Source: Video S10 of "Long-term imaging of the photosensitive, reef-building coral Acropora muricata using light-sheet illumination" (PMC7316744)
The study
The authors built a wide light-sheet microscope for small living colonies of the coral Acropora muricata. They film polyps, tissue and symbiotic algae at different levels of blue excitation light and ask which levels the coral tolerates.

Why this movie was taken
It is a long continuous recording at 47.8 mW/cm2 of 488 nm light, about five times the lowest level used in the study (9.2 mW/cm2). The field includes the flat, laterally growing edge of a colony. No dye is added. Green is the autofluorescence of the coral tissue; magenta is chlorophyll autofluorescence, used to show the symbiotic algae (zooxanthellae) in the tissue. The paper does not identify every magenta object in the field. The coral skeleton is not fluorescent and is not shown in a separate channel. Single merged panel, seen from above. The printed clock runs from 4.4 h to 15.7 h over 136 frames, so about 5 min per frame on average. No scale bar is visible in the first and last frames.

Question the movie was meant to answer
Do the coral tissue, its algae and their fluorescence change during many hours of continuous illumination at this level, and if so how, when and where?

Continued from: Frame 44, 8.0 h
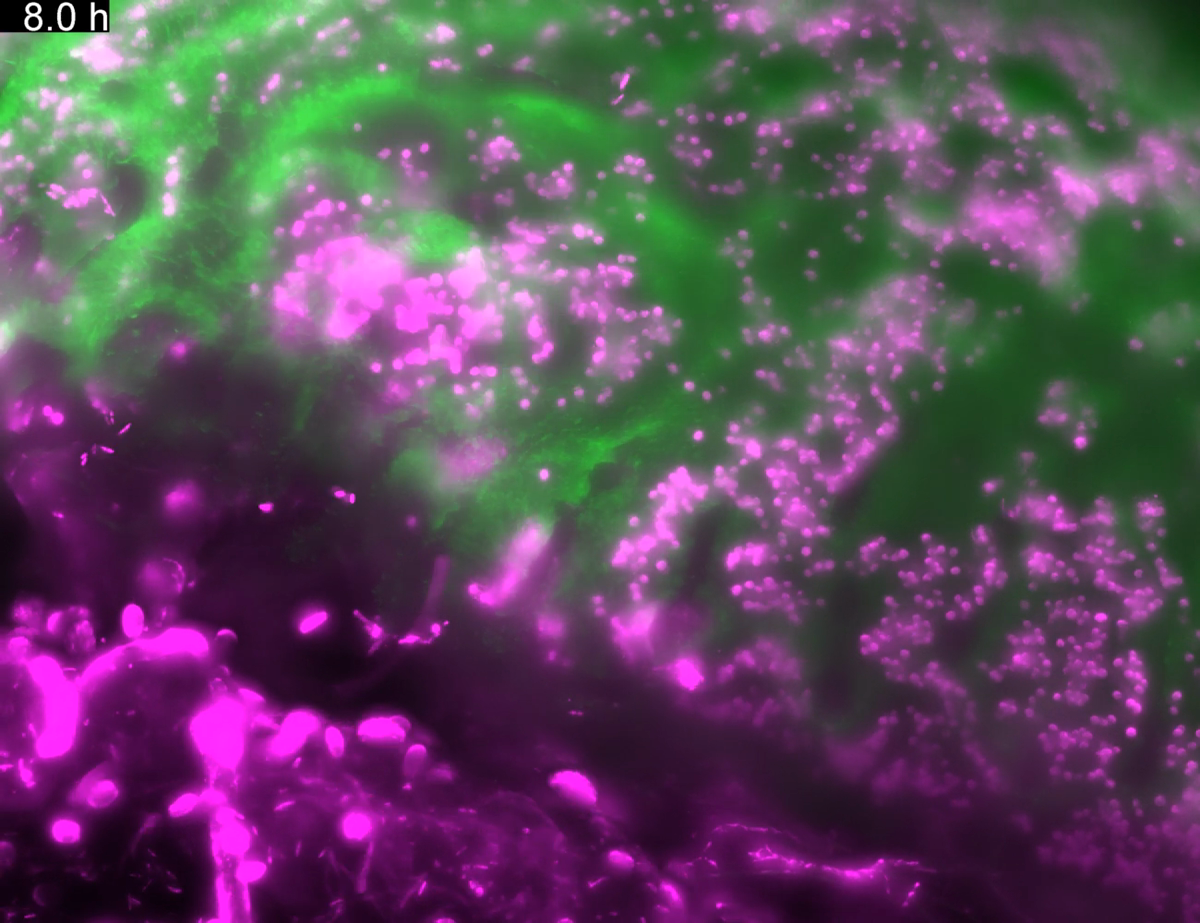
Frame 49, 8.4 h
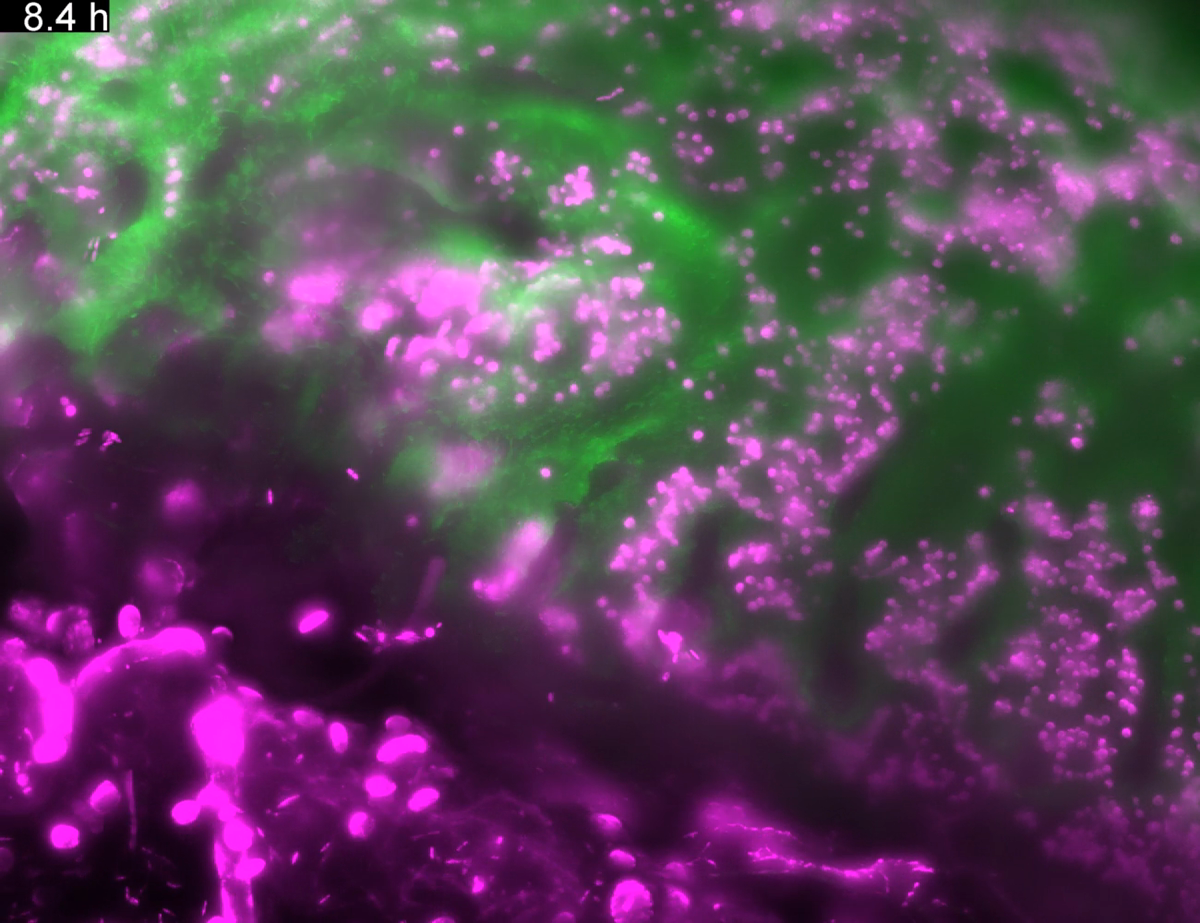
The polyp's two lobes contract in turn rather than together. The neighbouring lobe, calm at 8.0 h, pulls away from the outer fold around 8.2 h. A dark space opens between them, with dimmer zooxanthellae visible in it, probably in deeper tissue that the lobe had covered; whether this space leads to the gut is unclear. By 8.3 h the lobe has refilled and its algae again surround the dark centre.

The broader lobe then folds by 8.4 h: its outer algae blur, its dense mass flattens toward the cleft, and part of the outer fold dims, much like the 7.2 h posture. Sequential contraction with quick recovery again favours local muscle action over general light-driven withdrawal, though the latest fold has not yet had time to reverse.

Algal clusters in the surrounding sheet keep their places without evident bleaching. Outside, many oval bodies relocate, yet one in the gap stays put throughout, so it is probably attached or resting.

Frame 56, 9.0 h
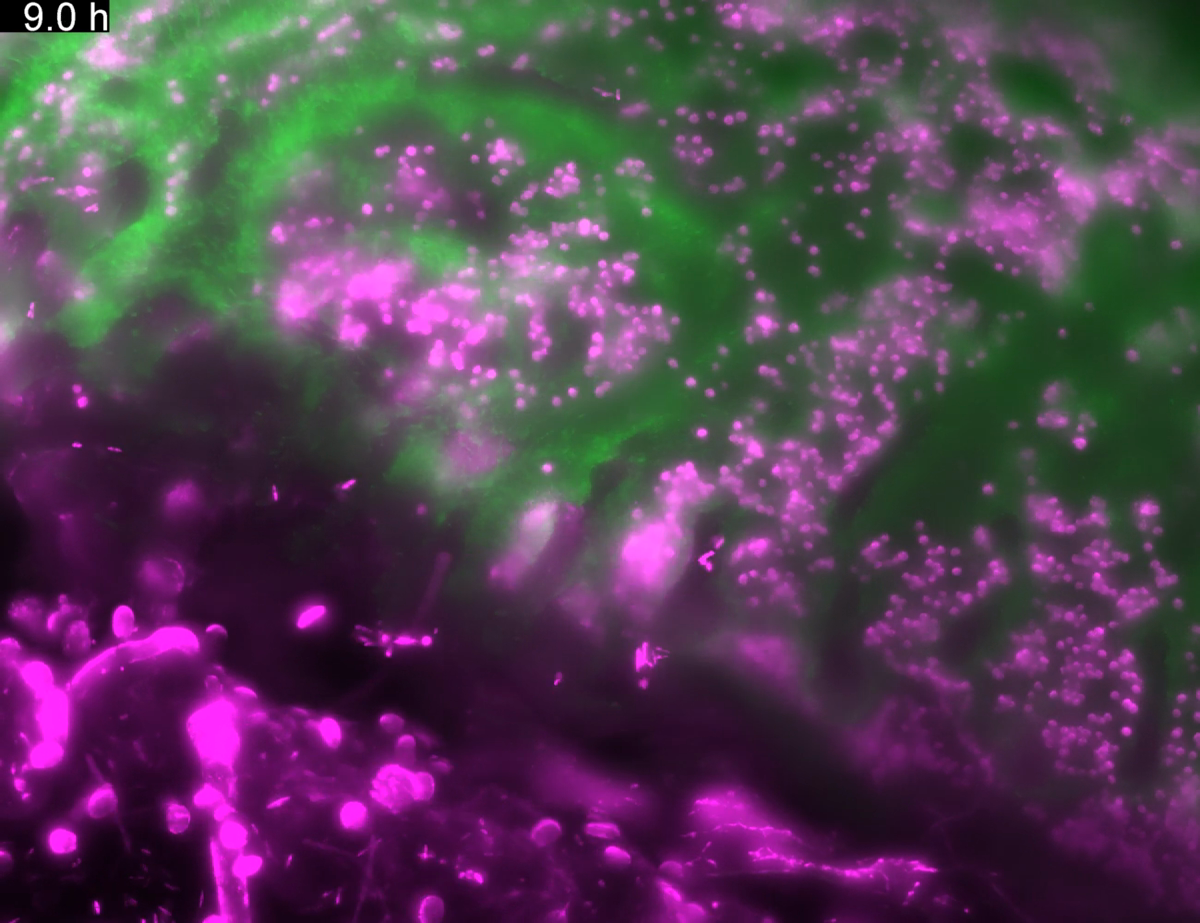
The coral tissue at the colony edge now changes shape conspicuously, late in this interval. A column of zooxanthellae keeps its form through 8.8 h; by 8.9 h its cells blur together, and by 9.0 h they form a compact, bright mass set back from the margin. The neighbouring edge also turns hazy. A rod cluster just outside stays sharp and nearly in place, so this is not a general focus shift: the tissue has probably contracted or lifted locally, piling its algae up rather than adding chlorophyll. The edge beside the polyp moves too, but slowly: it has crept inward by roughly two to four algal diameters since about 7 h, so some retraction may already have been under way. Whether this is ordinary movement or early light-driven retraction depends on whether it reverses.

The polyp reverses its 8.4 h fold: the broader lobe starts refilling by 8.5 h, dips briefly at 8.7 h, then expands, and by 9.0 h the outer arc is broad and continuous over separated algae. That recovery, and clusters elsewhere in the sheet without evident bleaching, argue against colony-wide stress.

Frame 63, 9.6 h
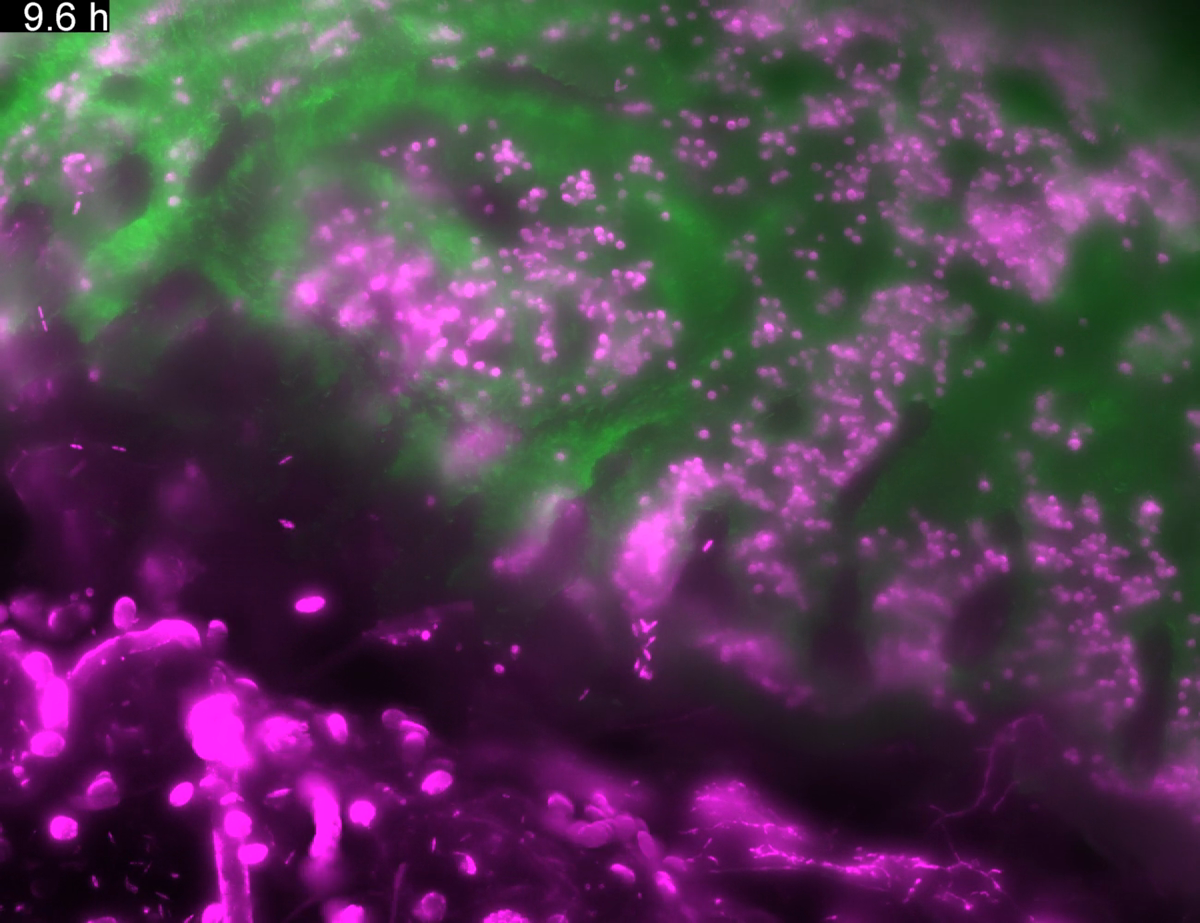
The coral's edge contraction does not reverse; it spreads along the margin. The compact algal mass formed by 9.0 h persists, and between 9.1 and 9.2 h the neighbouring marginal clusters blur and draw together, while the slots between them widen: dark gaps rise from about 0.4% to 2% of the sheet by 9.4 h. Their outer limit withdraws as a branched filament becomes visible just beyond. From about 9.4 h the sheet farther in also begins to slide toward the margin, by roughly one algal diameter by 9.6 h, carrying its algal clusters with it while growth outside hardly moves. The whole connecting tissue is therefore being pulled, not just its edge, and sustained retraction is now more likely than a brief twitch. Light stress is a plausible cause, but this recording alone cannot separate it from spontaneous movement. Zooxanthellae farther inside keep their clusters and chlorophyll signal, so the tissue is moving without evident bleaching.

The polyp remains responsive: a dark space opens between its lobes around 9.2 h and refills by 9.4 h.

Outside, elongated, lumpy chlorophyll-bearing bodies appear briefly, and a thick curved one arrives by 9.6 h. They could be small grazers carrying eaten algae, though drifting algal clumps remain possible.

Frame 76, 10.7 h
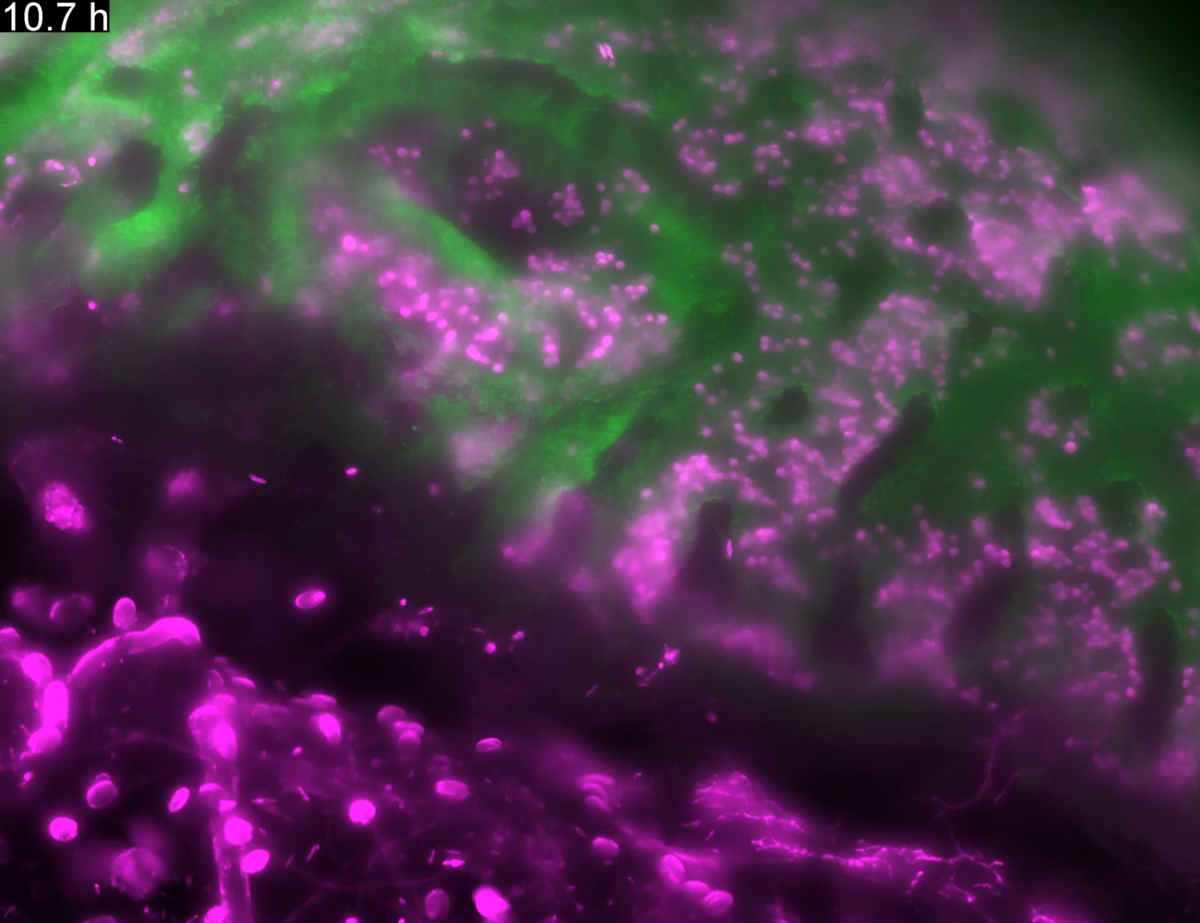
The polyp stops cycling and holds a contracted posture. By 9.7 h its lobe draws away from the outer fold, opening a dark space edged by a strongly fluorescent tissue ridge. Earlier gaps like this refilled within minutes; this one stays open through 10.7 h, with algal clusters dimmer inside it, probably in deeper tissue. Sustained muscle contraction or loss of gut fluid could explain this; in another stony coral, contraction is a primary response to both physical and living disturbance (PMC7287070). The polyp's earlier recoveries therefore count less against light-driven withdrawal.

The connecting sheet is under tension too. It keeps sliding toward the margin until about 9.9 h, two to three algal diameters in all, then slows. A thin dark seam now follows the outside of the polyp's wall, where it joins the adjoining tissue, and dark slots and round gaps farther in gain sharper borders, probably as tissue thins or draws down over non-fluorescent skeleton. The edge has not re-extended, though its compact algal mass loosens slightly. Zooxanthellae still occupy the tissue in clusters; they dim somewhat, but so does a free-living cell outside, so bleaching is not shown.

Outside, the thick curved body leaves by 9.7 h. A lumpy body arrives by 9.9 h and lingers while changing outline, consistent with a live protist or a loose algal clump.

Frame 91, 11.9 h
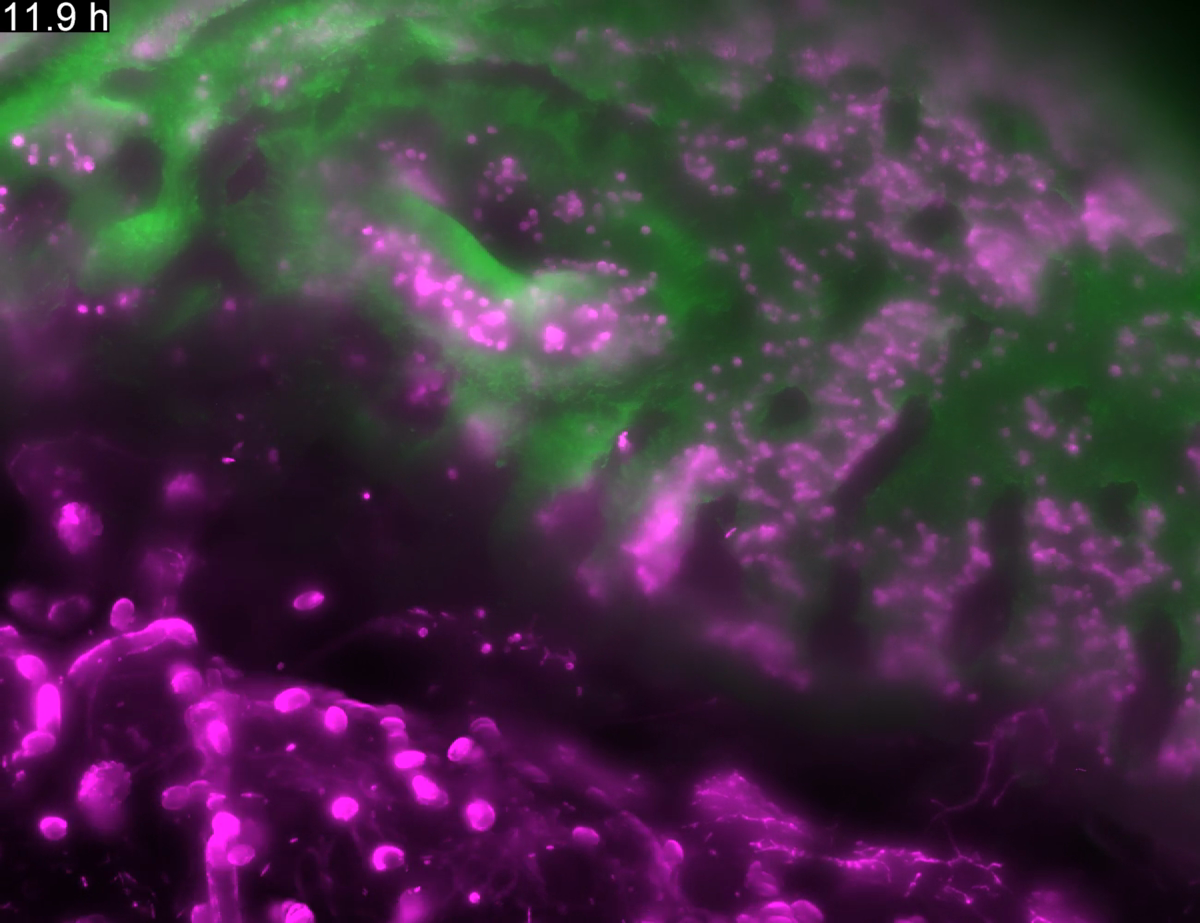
The polyp tightens its hold instead of relaxing. The lobe beside the open dark space narrows progressively from 10.7 to 11.9 h; its zooxanthellae, mostly separate at first, gather into a thin band of larger, brighter clumps along the tissue ridge, which becomes smoother and more strongly fluorescent. Slow, one-way change over an hour differs from the early muscular cycles and fits sustained contraction or loss of gut fluid. Crowding explains the brighter clumps, but some algae may have folded out of view or been lost; no expulsion is visible.

The tissue around the polyp gives way slowly. Its edge keeps retreating, the seam outside the polyp's wall deepens, and by 11.9 h a sharp-edged dark pit has opened in it on the colony-edge side. The marginal algal column narrows and its cells blur together. Farther in, clusters hold their arrangement and gaps grow only from about 2% to 3% of the sheet, so there is no collapse. Fewer separate algae can be resolved near the margin than at 9 h, but those left are also blurrier, so sinking out of focus may account for much of this.

Outside, elongated bodies with ring-like bands relocate repeatedly, clearest at 11.5 and 11.7 h. The banding and curved postures make small worms with algae-filled guts more plausible, though chains of algal cells could look similar. The oval body in the gap still stays put.

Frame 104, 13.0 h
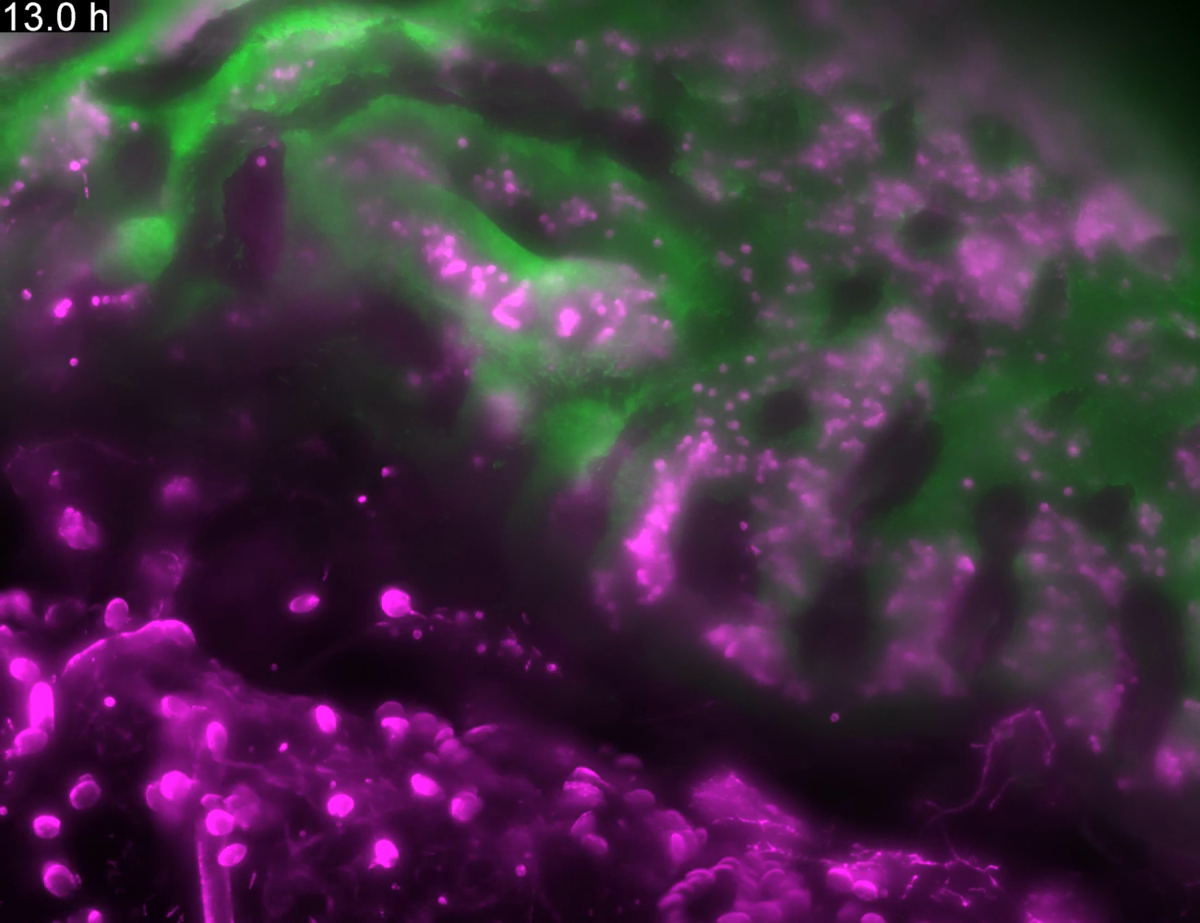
The coral's connecting sheet now opens up. Gaps between algal clusters widen in a burst between about 12.1 and 12.4 h, first beside the marginal column and then farther in, and keep growing, from about 3% to 8% of the sheet by 13.0 h. They divide the tissue near the margin into separate bands.

The polyp is also parting from its surroundings. The seam outside its wall becomes a wide trough from about 12.2 h, separating the polyp's rim from the bright band of adjoining tissue, and the pit on its colony-edge side lengthens abruptly around 12.8 to 12.9 h. Sharp, spreading borders fit tearing under the sheet's contraction, though sinking between unseen skeletal ridges could still contribute. Folded tissue on both sides fluoresces more strongly, probably because it stacks host protein. The inner lobe shortens, with fewer, clumpier zooxanthellae in view.

Inland clusters look sparser and hazier, which could reflect sinking out of focus, fading or some algal loss. Many algae keep a clear chlorophyll signal and no expulsion is visible, so bleaching remains unproven.

Outside, banded bodies come and go, and one lies curled by 13.0 h, which favours worms with algae-filled guts, though a coiled algal chain remains possible. A round chlorophyll-bearing body comes to rest in the gap.

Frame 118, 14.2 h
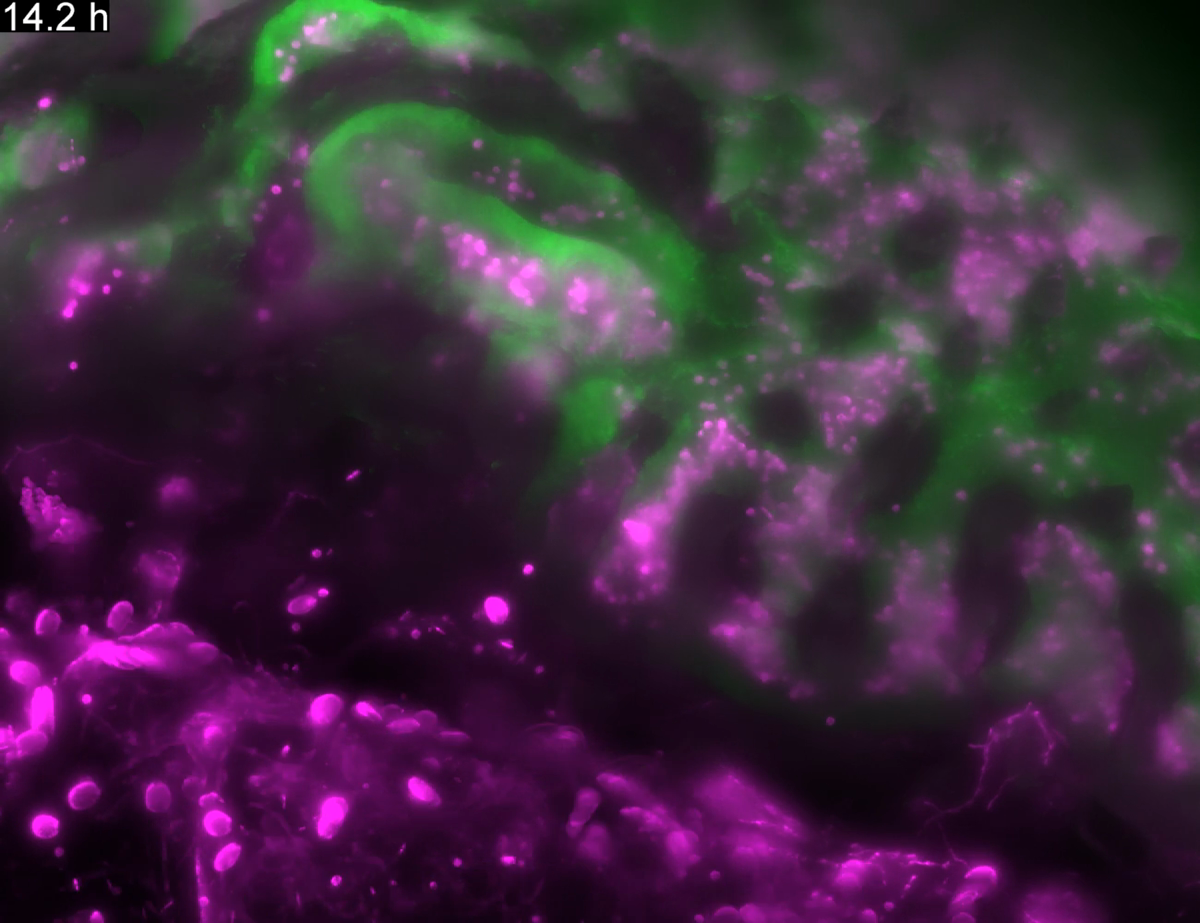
The polyp is now being isolated from the colony. The fluorescent bridge that ran from the adjoining tissue band toward the colony edge fades by about 13.6 h, the trough around the polyp widens, and its dark gap spreads inland into the sheet. The polyp's own rim meanwhile sharpens into a smooth, bright loop. Slow, one-way opening over an hour, with gaps growing from about 8% to nearly 15% of the sheet, makes tearing or tissue loss more likely than simple thinning, although no fragment is seen detaching. Host protein probably stacks where the remaining tissue folds.

Near the margin, the algal column loses its even shape from about 13.7 h and its lower cells form a bright clump by 14.2 h. Gaps stay wide, so nothing has recovered. Algae in the bands between them still show chlorophyll, so bleaching remains unproven.

A lone round cell, roughly zooxanthella-sized, appears in the gap by 13.4 h and stays nearby. It could be an expelled symbiont, but its origin was not seen.

Outside, the lumpy body loosens into a granular mass by 14.2 h, favouring a loose algal clump over a single protist.

